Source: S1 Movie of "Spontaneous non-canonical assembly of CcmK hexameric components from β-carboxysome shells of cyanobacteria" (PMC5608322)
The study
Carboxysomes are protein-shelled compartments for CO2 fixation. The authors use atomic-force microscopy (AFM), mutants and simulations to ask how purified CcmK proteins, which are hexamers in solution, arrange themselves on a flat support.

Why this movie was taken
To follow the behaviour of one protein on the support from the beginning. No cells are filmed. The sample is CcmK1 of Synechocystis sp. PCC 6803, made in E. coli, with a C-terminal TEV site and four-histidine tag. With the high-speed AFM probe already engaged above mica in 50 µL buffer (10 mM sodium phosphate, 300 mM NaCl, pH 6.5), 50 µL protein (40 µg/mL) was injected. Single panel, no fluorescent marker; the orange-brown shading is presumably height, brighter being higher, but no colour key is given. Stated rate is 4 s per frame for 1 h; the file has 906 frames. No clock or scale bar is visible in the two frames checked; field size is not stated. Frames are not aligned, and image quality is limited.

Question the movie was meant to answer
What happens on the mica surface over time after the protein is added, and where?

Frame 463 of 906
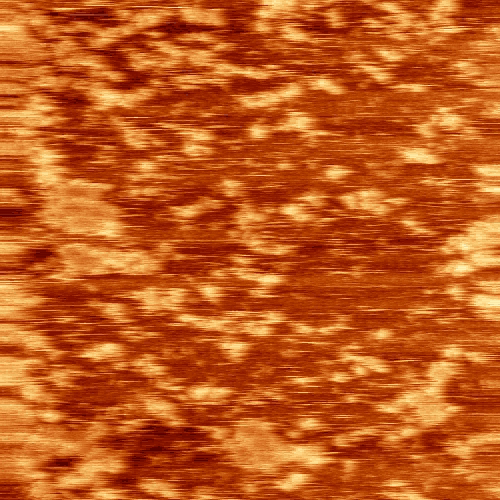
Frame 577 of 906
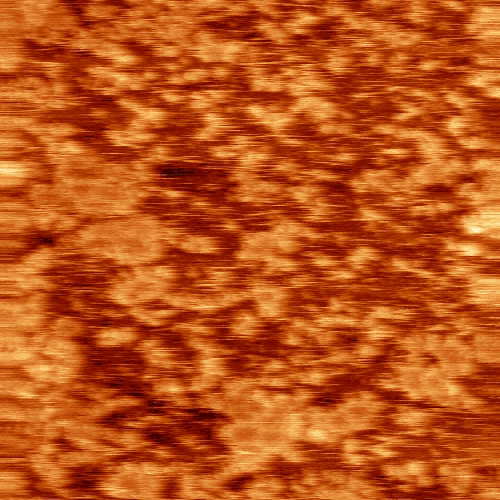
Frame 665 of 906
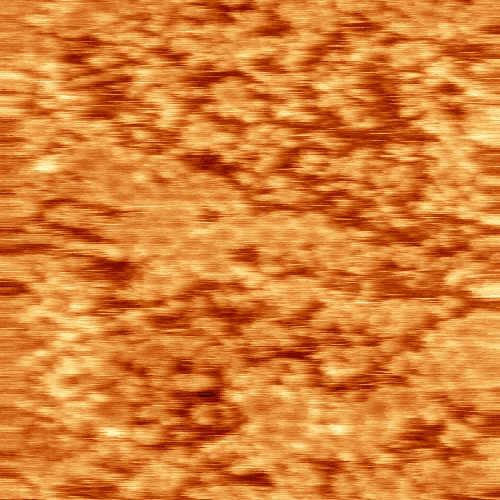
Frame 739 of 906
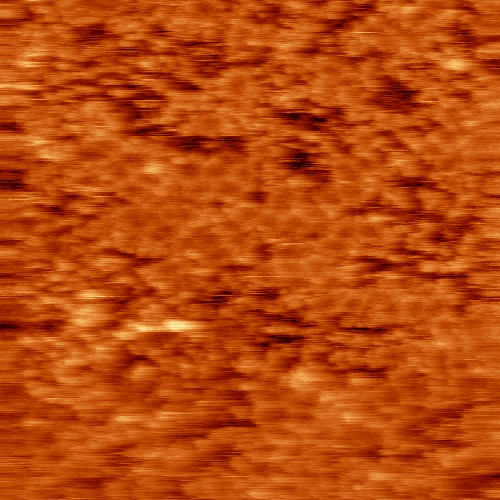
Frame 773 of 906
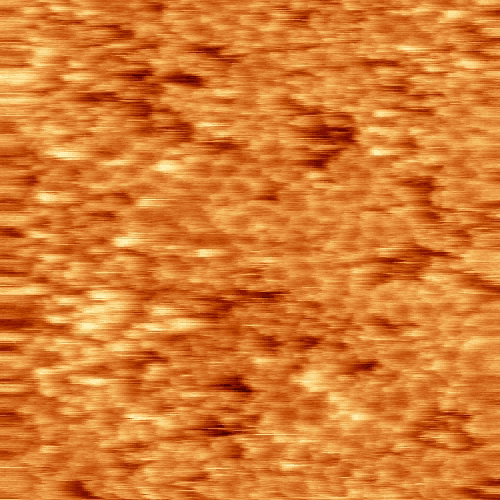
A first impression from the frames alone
The layer is a lasting mosaic of unequal polygonal cells, not one even lattice. Seen: low-centred cells with raised walls appear once patches exist. They keep their places over successive scans, differ in size, mostly have five to seven neighbours, and survive patch merging. Established: crystal packing of identical flat hexamers gives equal units with six neighbours. Inference: each cell is probably a cluster of hexamers that stops growing at some size, perhaps because hexamers tilt at its edge, and the layer spreads cell by cell. The study's simulation also gives small raised-rim patches, so the motif is not new. Its permanence and size spread during growth deserve measurement.

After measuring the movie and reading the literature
Carboxysome protein layer is an uneven lasting honeycomb
A carboxysome shell protein settling on mica forms small raised-rim polygons of unequal size, most of which can be found again minutes later, and the source paper already describes these polygons and explains them as curved clusters of hexamers.

Limits first. Hexamers cannot be resolved inside the cells, raw heights are unavailable, and no scan angle or rate was varied in these files, so the proposed mechanism is untested here. Cells at frame 463 are barely resolved; permanence is shown only later.

CcmK1, a flat six-fold shell protein, might be expected to tile mica as one even lattice. Instead the late layer is a honeycomb of low-centred, raised-rim cells. They belong to the sample: it drifts about 50 by 70 pixels, and the texture drifts with it, correlating with the final layer at 0.31 rising to 0.76 in sample coordinates and at zero or below in scan coordinates. The lower-edge patch fixes its pattern before the other two regions. Between frames 735-775 and 801-841, 40 of 48 central, 18 of 26 lower and 21 of 42 right-hand cell centres stay put, against 12-23% by chance. In S1, neighbour counts and local order barely differ from randomised surrogates, so those numbers do not support the reader.

S2, a preformed layer, is clearer. About 150 interior cells per window have mostly five or six neighbours and an area spread of 30-39%. The size differences are real: areas of matched cells agree between interleaved scans at r 0.87-0.95. After 980 s, 195 of 247 cells are still matched, against a ceiling of 93-95% and 7-14% in shifted controls. In the later half 267 of 297 survive 360 s. A dip midway follows one poorer window. Real slow change in up to about 15% of cells remains possible, and the paper itself reports shape changes in images 15 min apart, or tip effects.

The explanation offered, clutches of hexamers tilted at their rims, is the paper's own: heterogeneous polygons averaging 720 square nanometres, at least 16 hexamers, rims lower than one hexamer. Mutants and truncations lie flat, as do CcmK2 and CcmK4, and a model with a preferred bend gives raised-border patches of 15-20 units. But these do not fuse, and untagged CcmK1 is flat, so curvature as the cause is likely rather than shown.

The paper also tells the growth story, circles this lower-edge patch in frames of this movie (S6 Fig) and shows the cells in a 123-frame average (S7 Fig). It lacks only distributions and per-cell lifetimes; the other papers I opened did not supply them in the passages read. The finding is real, but it is the published result.

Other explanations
1. Scan, probe or feedback texture. Against: tracks 50-70 px of drift and vanishes in scan coordinates; in 2 of 2 experimental movies; absent from flat proteins in stills. Scan angle and rate untested. Probability 0.02.
2. Scan smear and tip shape. Real in S1, where features are drawn out along the scan line; it distorts sizes but does not create the cells. As the whole explanation 0.03.
3. Flat lattice with loose or tilted protein at the seams, or a tag-driven effect without intrinsic curvature. Against: rims lower than one hexamer; Lys3 tag also gives mosaics, tagged mutants stay flat. For: untagged protein is flat and hexamers are unresolved. 0.15.
4. Continuous remodelling rather than a lasting pattern. For: the paper reports size and shape changes in five aligned images at 15 min intervals, while itself allowing for tip perturbation; my 79% at 980 s lies below the 93-95% ceiling. Against: much of the shortfall in the first half coincides with one poorer window (frames 47-54: already 230 of 284 after 120 s, mostly apparent merges), and later pairs keep 89-96%. Slow change in up to about 15% of cells is not excluded.

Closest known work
Nearest: PMC5608322 (source, opened): same mosaic, same explanation, same early patch; left over are only per-cell statistics. PMC10109471 (opened, passages): same group's 2023 comparison of curving tendencies; no per-cell tracking in passages read. PMC6788708 (opened, passages): AFM of mixed CcmK hexamers; CcmK1/K2 mixtures assemble poorly; cites the curved CcmK1 assemblies. PMC6372710 (opened, passages): high-speed AFM of Hoch_5815 single-layered hexamer patches, dynamics by area; no honeycomb in passages read. PMC4139245 (title and opening only): PduA nanotube-like structures.

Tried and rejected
Neighbour number and psi6 as evidence of order in S1: surrogates nearly equal. S2 tracking without local registration suggested steady loss, 91% to 46%; de-warping removed most of it. My first reading of a check, a real early loss followed by a plateau, was replaced after a check showed a poor window at frames 47-54. Regional cell-size differences in S2 (median 203 px middle left, 151 px upper right) are confounded by scanner distortion and merged segments. First S2 script failed on image shape.

